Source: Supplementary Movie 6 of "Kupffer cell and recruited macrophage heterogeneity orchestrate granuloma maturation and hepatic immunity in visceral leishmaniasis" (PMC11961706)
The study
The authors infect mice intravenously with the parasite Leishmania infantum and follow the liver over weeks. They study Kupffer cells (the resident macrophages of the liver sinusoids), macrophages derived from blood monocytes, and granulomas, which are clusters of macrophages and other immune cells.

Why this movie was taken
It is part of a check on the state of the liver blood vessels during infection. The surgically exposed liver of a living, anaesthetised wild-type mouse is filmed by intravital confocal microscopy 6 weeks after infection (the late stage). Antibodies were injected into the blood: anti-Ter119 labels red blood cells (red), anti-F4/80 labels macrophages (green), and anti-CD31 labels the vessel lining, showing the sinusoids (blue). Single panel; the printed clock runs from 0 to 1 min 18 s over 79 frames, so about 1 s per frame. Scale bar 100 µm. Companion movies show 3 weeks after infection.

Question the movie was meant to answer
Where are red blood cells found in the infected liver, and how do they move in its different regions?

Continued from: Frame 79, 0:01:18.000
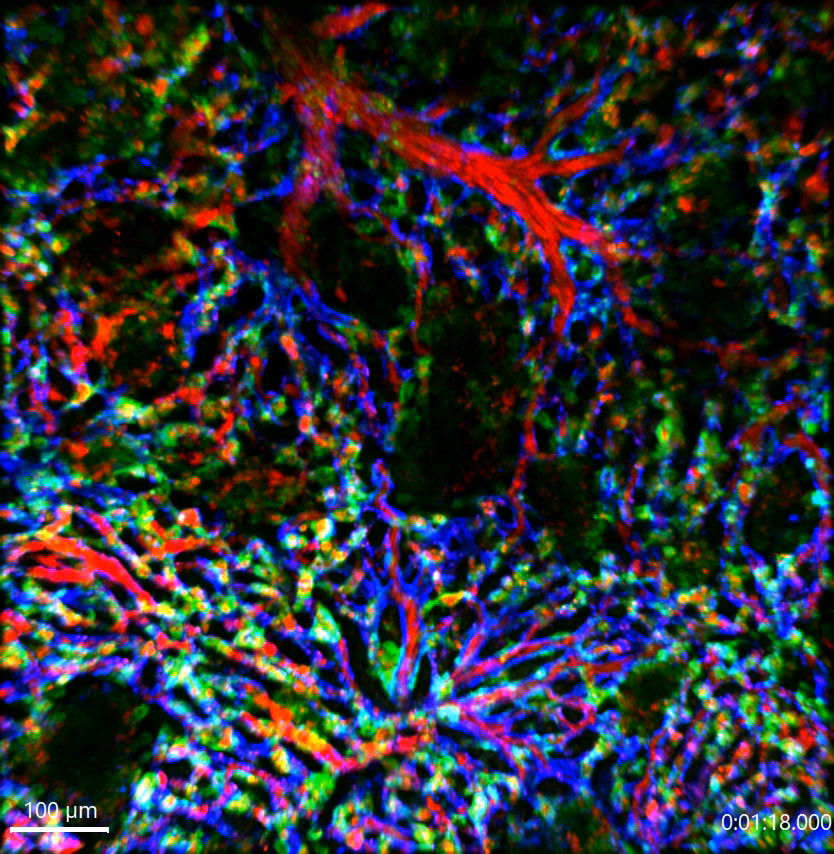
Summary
Blood reaches liver sinusoids through larger vessels, squeezes past hepatocytes and resident macrophages, and leaves through draining venules. In this 6-week infected liver, the large branching trunk carried Ter119-labelled red cells from 0 to 78 s. Its streaks rearranged between frames, indicating rapid flow, although its direction was never proven. Beyond it, CD31-lined sinusoids filled and emptied within seconds, as in the right rim channel of the largest probable granuloma, which filled at about 10 s, emptied, and refilled from 64 s. Some changes lasted longer. The fan of sinusoids beyond the trunk's left limb lost its red cells between about 40 and 60 s and stayed empty. A lower-right sinusoid was packed from 26 to 53 s and cleared within about 1 s. A channel below the convergence filled by 39 s and did not clear. The trunk stayed full throughout, so uneven sharing at branch points and plugging probably explain most swings. Ter119 spots inside lesions did not follow these swings. The tissue deformed slowly, by up to about 16 µm late in the movie, without obvious macrophage migration or loss of CD31-lined walls.

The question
The movie answers this partly. Red cells occupy the large vessels, many sinusoids, the channels along granuloma rims and, as scattered spots, the probable granulomas themselves. They stream through the trunk in every frame, pass intermittently through sinusoids and rims (right rim: compare 10, 30 and 78 s), and are held for tens of seconds in a few sinusoids. Within CD31-poor lesions no through-flow is detectable; spots hold their places over seconds, though in the largest lesion their pattern changes gradually over the movie. What remains unclear is flow direction, speed and whether the spots are trapped, extravasated or engulfed cells, because sampling was about 1 s, one plane is available and depth shifted slightly. A companion 3-week field shows more continuous red-cell columns and also persistent Ter119 inside F4/80-rich clusters. That suggests lesion-held signal can be present earlier, but one field per stage and no uninfected liver cannot show that infection causes the patchiness.

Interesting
1. Red-cell hold-ups can reverse abruptly (lower right, packed 26–53 s; beside the small lesion, about 63–71 s), while the fan beyond the left limb emptied and was not refilled. Enlarged macrophages or passing leukocytes may narrow or plug sinusoids. I am fairly sure of the filling and clearing, unsure of the cause. Faster line scans with labelled leukocytes, compared with uninfected livers, would test it.

2. A packed vessel group at the lower left lengthened by about 40 µm in the first 15 s and then kept much the same outline to 78 s, suggesting stalled or very slow cells. Confidence is moderate, since steady replacement could look similar in so bright a signal. Photobleaching or a pulse of dye-labelled red cells would show exchange, and platelet and fibrin labels would test for clotting.

3. Compact bodies positive for both Ter119 and F4/80 sit beside the largest lesion, and Ter119 spots lie inside it. Macrophages may be engulfing red cells, or Kupffer cells may carry them in: in *L. donovani* granulomas, Kupffer cells gather from neighbouring sinusoids (PMC2837408). Confidence is low, because overlap in depth is possible and because anaemic *L. donovani*-infected mice had red-cell-engulfing macrophages mainly in the spleen, with none detectable in the liver (PMC4778860). High-resolution z-stacks with lysosomal and iron markers would distinguish engulfed, attached and extravasated cells.

